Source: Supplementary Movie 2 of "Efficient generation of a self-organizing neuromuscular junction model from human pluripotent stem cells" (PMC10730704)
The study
The authors differentiate human pluripotent stem cells in adherent dishes, through a shared progenitor stage, aiming to grow spinal cord neurons and skeletal muscle together in one culture, and test how the two tissues develop and work together.

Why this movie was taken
It is part of the functional tests of cultures from healthy control lines (H1 and XM001 were used; which one is shown is not stated). It is unstained brightfield, so grey levels report no marker. Several clips appear to be joined: the authors describe films at day 50 and day 75, and tests with 10 µM acetylcholine (the transmitter motor neurons release onto muscle) and 10 µM curare (a blocker of the muscle acetylcholine receptor). The last frame is labelled day 75, 10 µM curare; the order of the other clips is uncertain. Printed clocks run from 12 October to 30 November 2020, so the clips are separate recordings. Recordings for contraction analysis lasted 3 min per region with a 20x setting; playback speed and scale are not given.

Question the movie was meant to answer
Is there movement in the cultures, and does it differ with age or with either drug?

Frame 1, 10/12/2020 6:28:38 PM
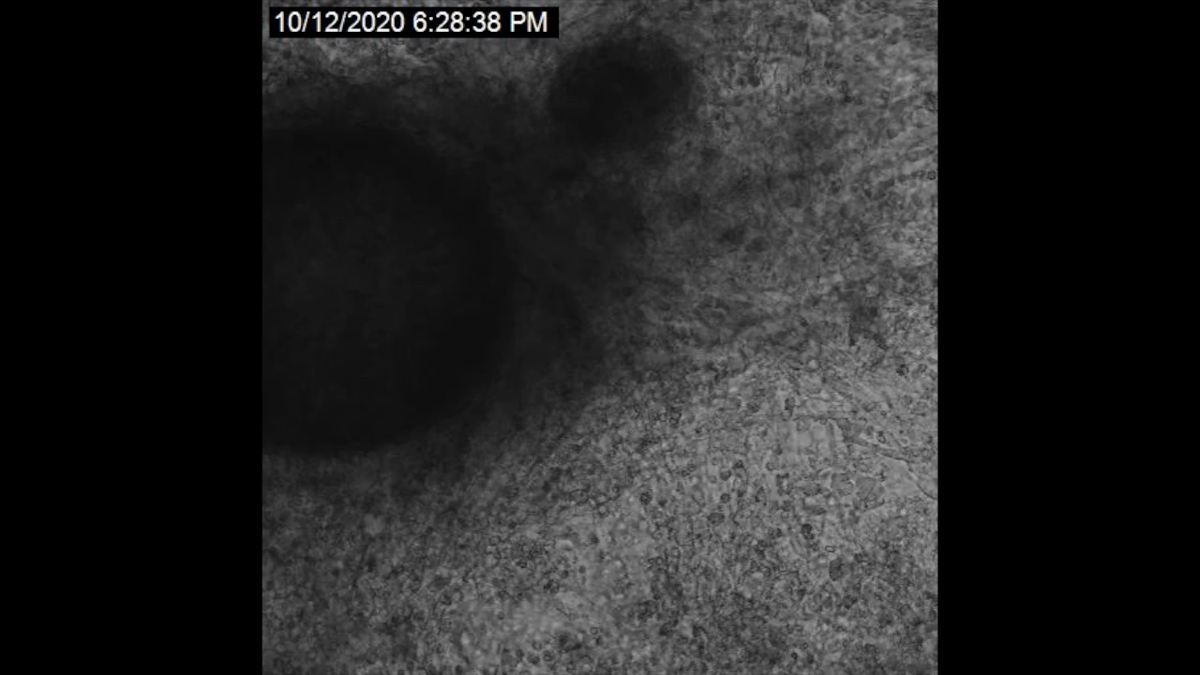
This culture pairs the two halves of a motor unit, spinal neurons and skeletal muscle, both grown from one human progenitor pool. In a working pair, a motor neuron fires and releases acetylcholine, nicotinic receptors on the muscle fibre open and depolarize its membrane, the sarcoplasmic reticulum releases calcium, and actin and myosin shorten the fibre. Cultured myotubes can also twitch without nerve input, so movement alone does not prove a working synapse. The drugs probe that link: added acetylcholine drives the receptors directly, while curare occupies them and should stop only contractions that depend on them.

Here the cells have built a thick, uneven tissue. A large mass and a smaller neighbour are packed too deeply to transmit light, and a dense bridge of tissue joins them. Around them spreads a thinner layer of rounded cells and fine strands, some aligned in bundles running outward from the masses. The masses are probably clustered neurons and the bundles neurites or myotubes, but without staining neither identity is certain. If muscle shortens, the tissue attached to it should be tugged along. A single still cannot show whether anything is contracting, so this is only the reference position, with age and treatment not marked.

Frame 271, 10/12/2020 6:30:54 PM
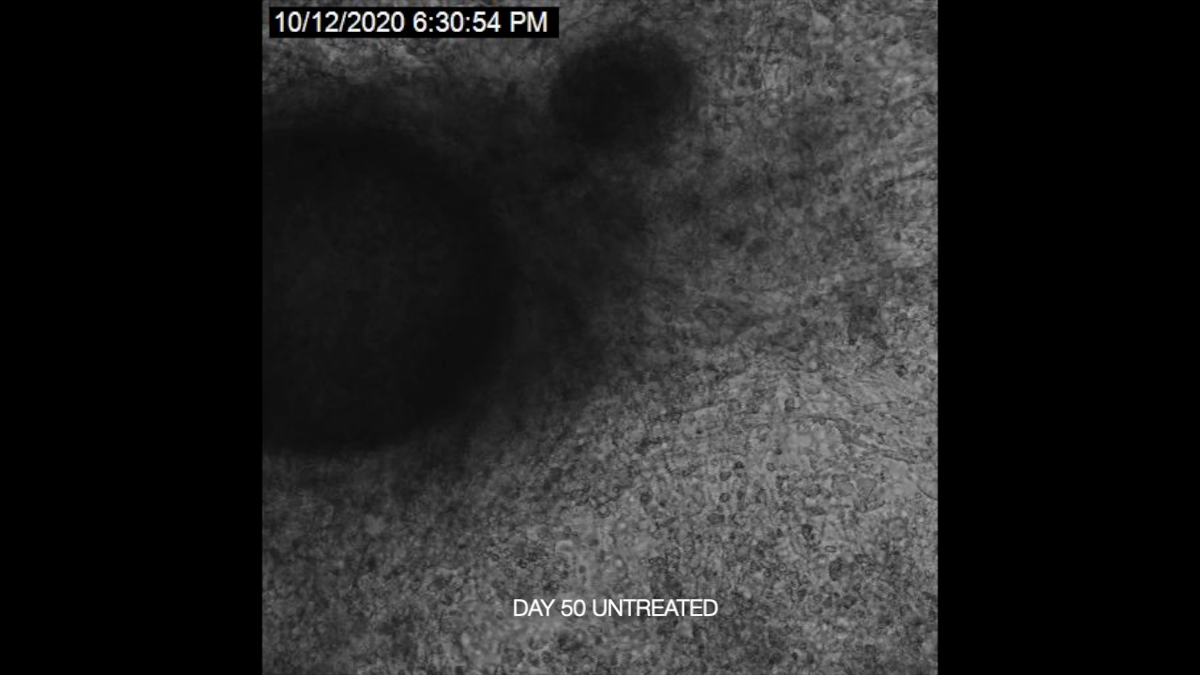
At day 50 with no drug added, muscle in this culture contracts, briefly and at least twice. At 6:29:02 the tissue over the bridge and the smaller mass is pulled away from the large mass, while the thin layer farther out moves the opposite way, toward the masses. The large mass itself hardly moves, so this is a convergence inside the tissue, as when fibres between the two sides shorten, and not a nudge to the dish. The shift is only about 3% of the smaller mass's width. Most of it is gone two seconds later and the rest within a few seconds more.

A second movement is beginning or under way at the end of the interval, at 6:30:54. It is mostly confined to a band of strands in the thin layer beside the large mass, which is displaced sideways, with a faint tug on the smaller mass. The two events involve different parts of the tissue, so probably different groups of fibres fire at different times.

These movements are spontaneous, driven either by motor neuron firing or by the myotubes' own excitability; without a blocker these cannot be separated. In other work, human muscle cells grown without neurons typically do not contract spontaneously, and began to do so 7–10 days after innervation by spinal explants (PMC7909653), which makes neural drive plausible here. This clip is the untreated day-50 baseline.

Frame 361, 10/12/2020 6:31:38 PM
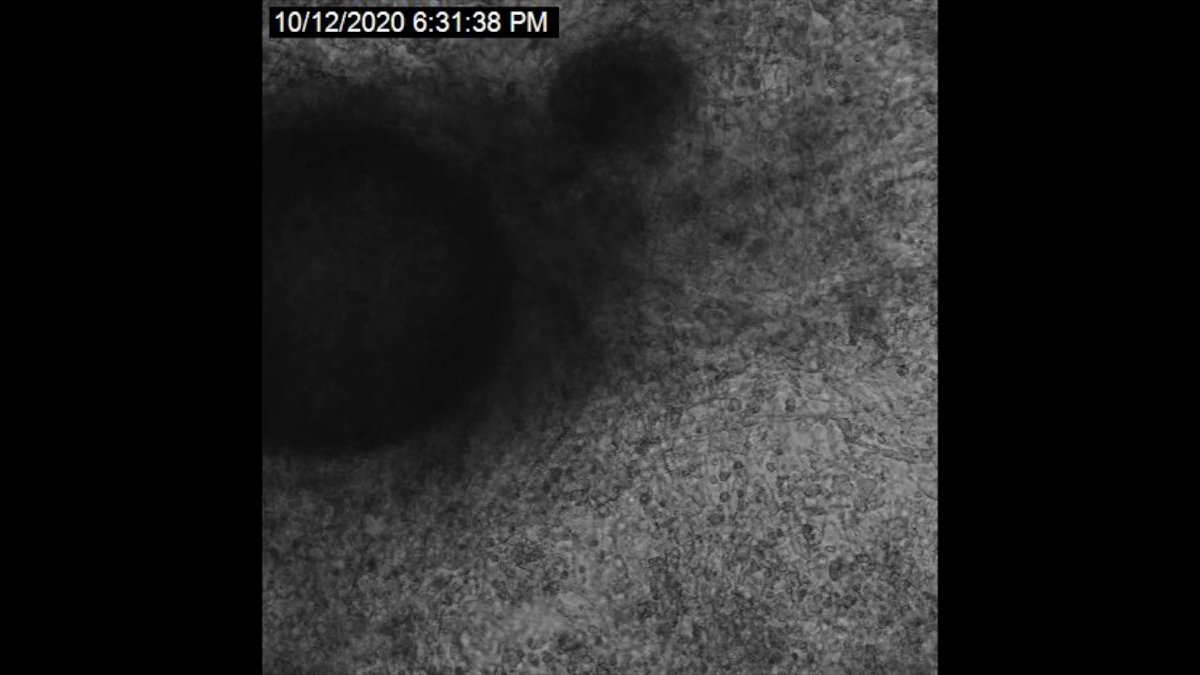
The day-50 tissue relaxes from its second spontaneous contraction and then stays almost still to the end of the untreated recording. The band of strands beside the large mass is back in place by 6:30:56, two seconds after it was displaced, and the smaller mass returns with it. Such a quick, complete return is what a twitch or short burst gives, as calcium is pumped back into the sarcoplasmic reticulum and the surrounding cells spring back. A drift of focus would not reverse so neatly in one band of strands while neighbouring cells stay put.

For the remaining 40 seconds only faint local flickers appear and no group of cells is pulled toward an anchor. The two dense masses and their bridge keep their shape, so nothing stays contracted. Two contractions in three minutes is sparse activity: probably few fibres here are mature enough to shorten, or their drive is infrequent. Twitches that begin and end within two seconds could still be missed.

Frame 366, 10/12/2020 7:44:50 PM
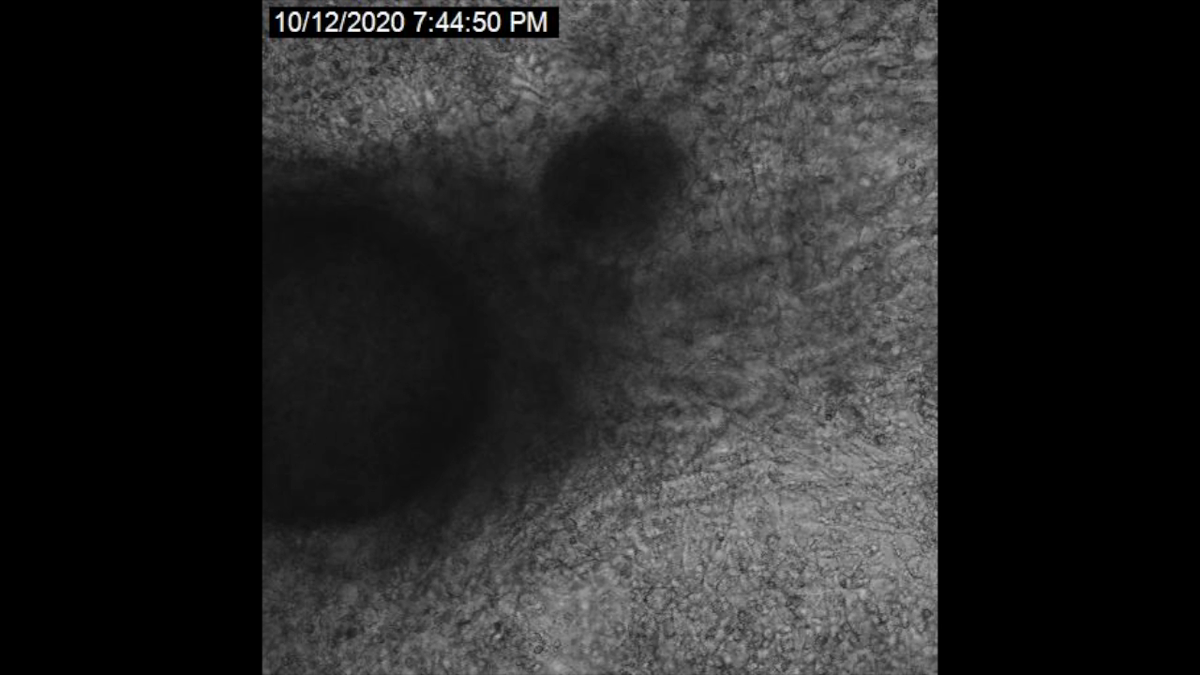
The same day-50 tissue has kept its architecture through a 73-minute gap between recordings, so nothing here shows that muscle contracted. The large mass, its smaller neighbour and the bridge joining them all sit lower together at roughly the same spacing, as expected if the dish was moved and put back. Muscle shortening would instead draw tissue toward an anchor and distort the bridge.

Beside the large mass, aligned strands fanning outward stand out more, while the rounded cells are less distinct. Since focus has also changed, this probably reveals another layer of the tissue, with neurites or myotubes, rather than new growth.

The pause would allow a drug to be added, but no treatment is marked. Acetylcholine should depolarize fibres that carry receptors, though prolonged exposure desensitizes those receptors; curare should silence nerve-driven twitches. The preserved shape argues against strong, lasting contracture, but this first moment of the new recording cannot reveal brief twitches.

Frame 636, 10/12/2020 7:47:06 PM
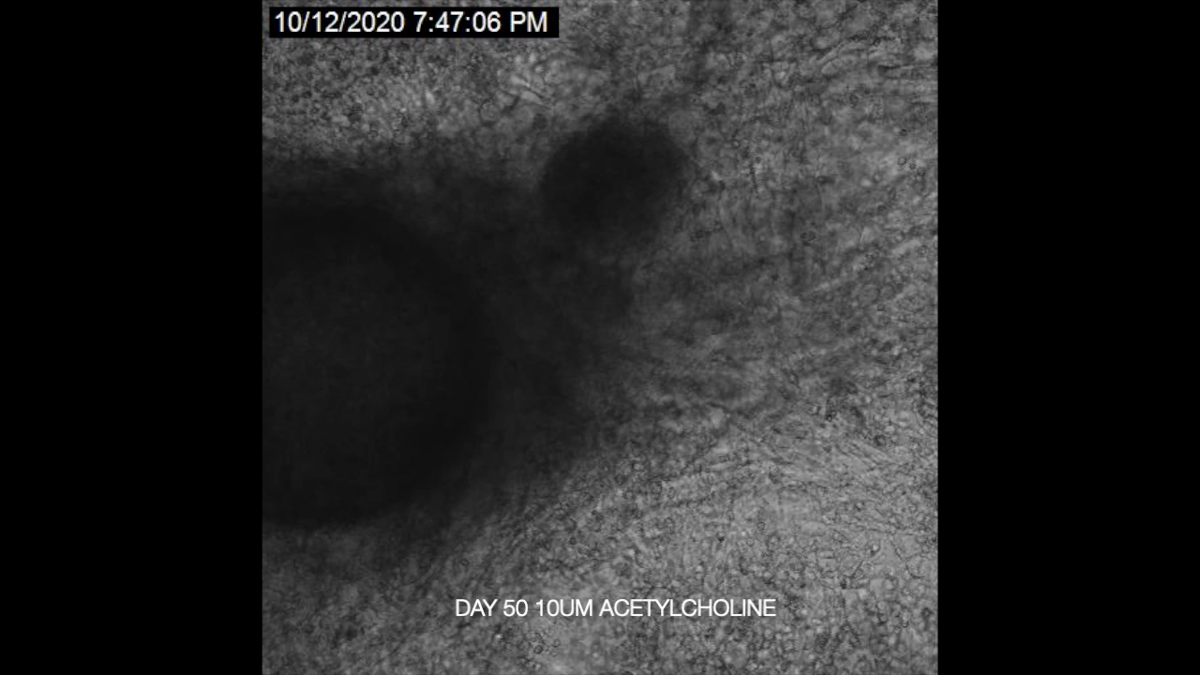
The day-50 culture contracts repeatedly in this recording, now marked as 10 µM acetylcholine, but each pull is small and local. Clear movements come at about 7:45:08–7:45:10, 7:46:08, 7:46:22 and 7:46:50. Some tug the smaller mass and the cells next to it, twice together with a bundle of strands on its far side; others move the tissue fringing the large mass. Each has largely reversed within about two to four seconds, while the large mass and the rest of the layer stay still, so neither a moved dish nor a general focus change explains them.

Several sites take turns, with the area around the smaller mass active more than once. This fits separate groups of fibres, each firing on its own schedule, rather than one wave of depolarization across the culture. Added acetylcholine could be opening receptors on the fibres or exciting the neurons that drive them. The movements are more frequent than in the untreated recording but no larger, and the counts are low, so chance remains possible.

No shortening is held, although the transmitter is presumably present throughout. Acetylcholinesterase may have degraded some of it, or receptors may have desensitized, since the time of addition is not shown.

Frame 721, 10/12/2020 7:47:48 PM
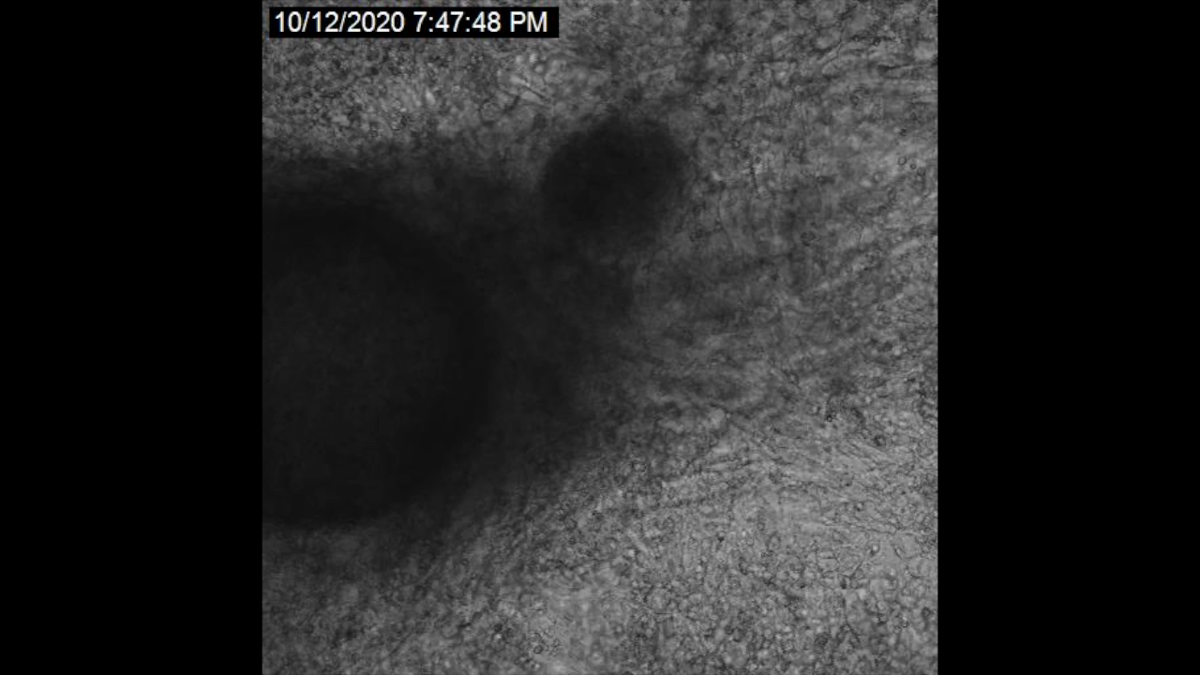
The day-50 culture keeps twitching weakly to the end of its acetylcholine recording. At 7:47:26 and again at 7:47:34 the smaller mass and the cells around it are pulled away from the large mass, and each time they are back by the next two-second look. The same site moved in the same direction earlier, so one group of fibres attached to the smaller mass probably fires repeatedly. A fainter flicker at 7:47:12 involves only a short stretch of strands in the thin layer. The large mass stays still throughout.

Over about three minutes the transmitter therefore goes with at least six small contractions and no sustained pull. In other preparations, muscle receptors held in acetylcholine desensitize with time constants from tens of milliseconds to minutes (PMC6767687), so steady depolarization would not be expected to last. Intermittent twitching would instead need repeated nerve firing or action potentials that the fibres generate themselves. That the tissue moves so little suggests the fibres are still few, or weak compared with the thick tissue they pull.

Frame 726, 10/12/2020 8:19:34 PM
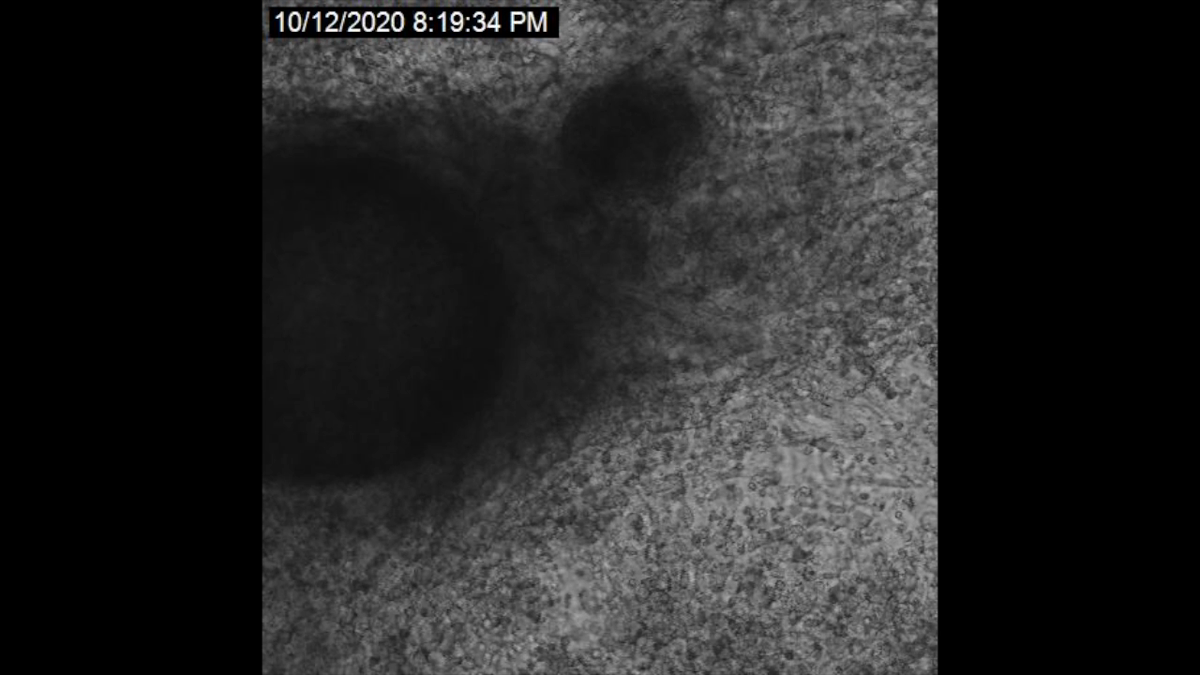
The day-50 tissue has kept its form through a 32-minute pause, with no sign of lasting shortening in between. The large mass, its smaller neighbour and the bridge have moved together in the same direction by about the same amount, which fits the dish being repositioned; a contracting fibre would have changed their spacing more. In the thin layer, rounded cells now stand out and the fanned strands have faded, most likely because the focus sits at a different depth rather than because neurites or myotubes withdrew.

No treatment is marked yet, but after the untreated and acetylcholine recordings this is probably the curare test. Curare competes with acetylcholine for nicotinic receptors and should stop twitches that depend on them, while leaving any that myotubes generate themselves. This region gave at least six small contractions in acetylcholine and two without it, so there is activity to abolish, although against the sparse untreated baseline a quiet minute alone would mean little.

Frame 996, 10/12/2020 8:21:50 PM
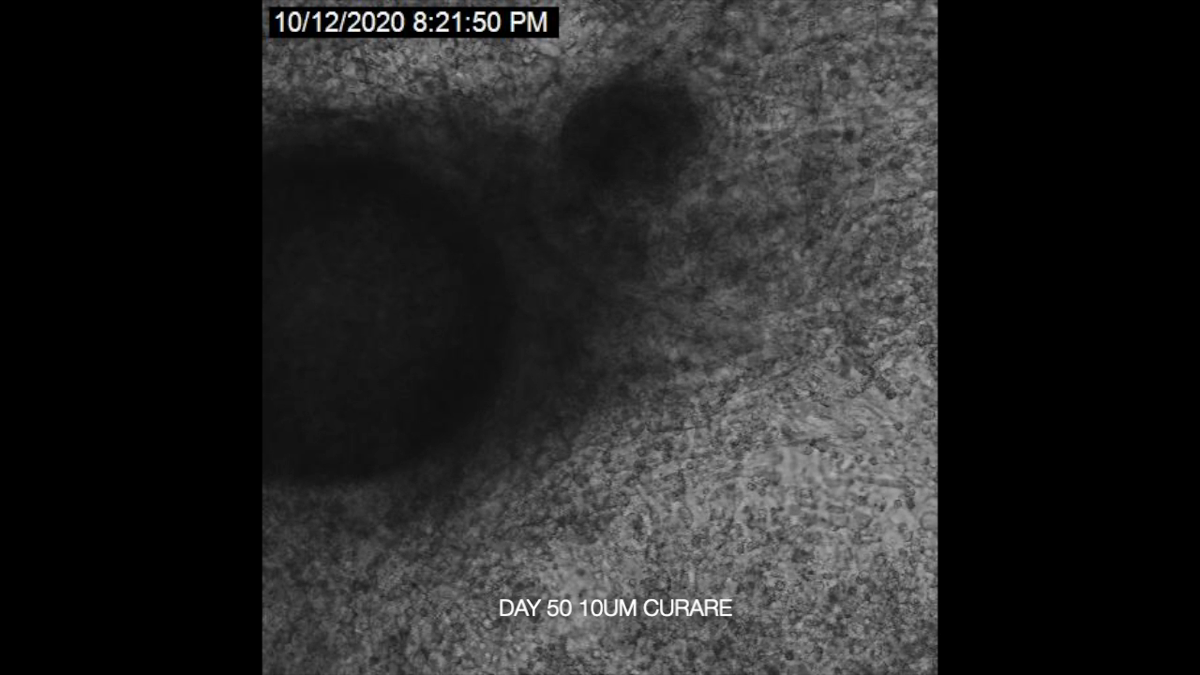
The day-50 culture stops contracting under what is now confirmed as 10 µM curare. Over these two-plus minutes no part of the tissue is pulled and released: the smaller mass, the bridge and the strands beside the large mass, all of which moved earlier, hold their places at every two-second look. The only motion is a tiny isolated flicker near 8:20:52 and very slow drift.

This is what block should look like. Curare occupies nicotinic receptors without opening them, so nerve-released transmitter no longer depolarizes the fibres, while calcium release and the contractile machinery remain intact. Fibres able to excite themselves should still twitch, and none visibly does. In other human stem-cell cultures, curare likewise suppresses spontaneous contractions, and so does botulinum toxin, which blocks transmitter release (PMC8346474).

The inference is limited by the small number of twitches beforehand, especially the two in the untreated recording. Focus also differs from the acetylcholine clip, so very small tugs could be harder to see. Whether the acetylcholine was washed out first is not shown; any left would compete with curare at the same receptors.

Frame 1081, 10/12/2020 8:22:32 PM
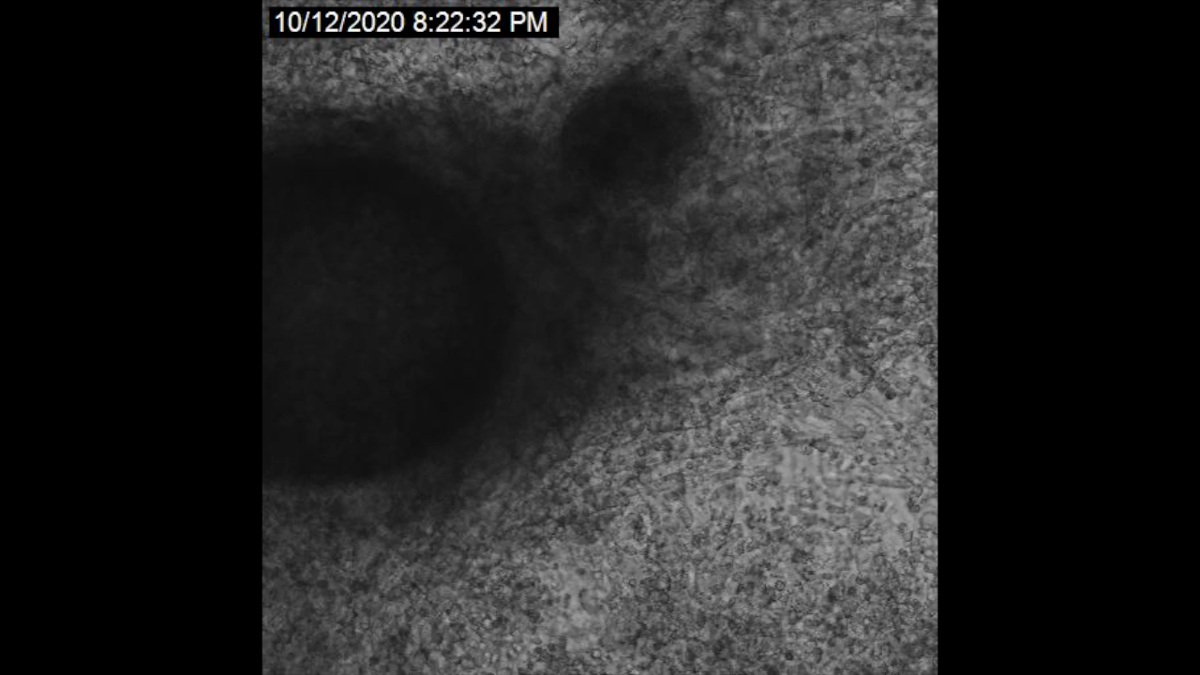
The day-50 culture stays still to the end of its curare recording. Over these 42 seconds the two dense masses and their bridge keep their spacing, and the rounded cells and the fine strand beside the large mass hold their positions relative to one another, with no shared pull toward an anchor.

Across the three recordings, each about three minutes long, this region contracts at least twice untreated, at least six times in acetylcholine and not clearly in curare. The order fits contractions that need open nicotinic receptors, on muscle fibres or on the neurons that drive them. Against the acetylcholine recording the silence is suggestive; against two untreated twitches it could be chance. Curare also came last, so fatigue or fading drive is not excluded, and no washout shows recovery. The tissue stays intact for nearly two hours, so detachment or collapse does not explain the quiet.

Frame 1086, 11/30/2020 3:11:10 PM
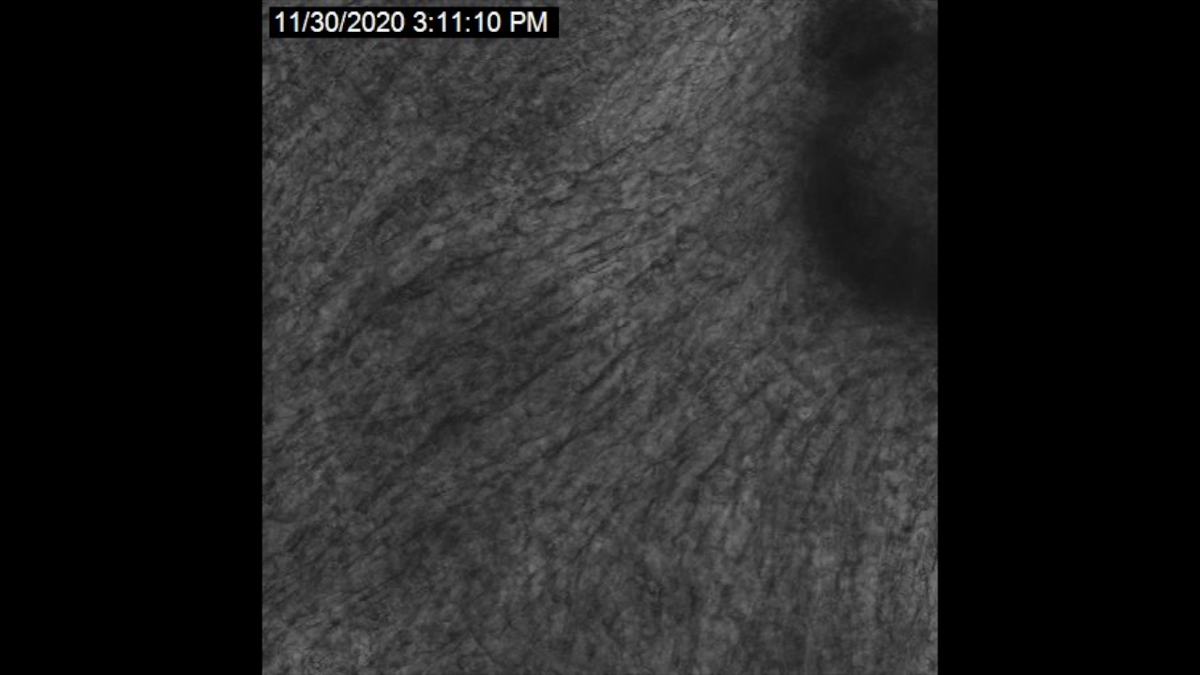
This is a different piece of tissue, and its cells are packed into long, roughly parallel strands instead of the mostly rounded cells of the day-50 region. The strands run obliquely across most of the layer and turn beneath a dense mass, probably following lines of tension or contact guidance between cells. They could be myotubes, neurite bundles, supporting cells or a mixture.

The clip is probably the day-75 series, but 49 days have passed on the clock, so a day-50 dish would now be near day 99. If the day-75 label applies, this is a separate differentiation, and the difference in order cannot be credited to age alone.

If many strands are muscle, alignment matters mechanically: fibres shortening along a shared axis add their forces, whereas disordered ones partly cancel. More myotube fusion and sarcomere assembly by this stage would strengthen that pull, though neither can be seen here. This opening moment shows no movement and marks no treatment, so it serves only as the reference position.

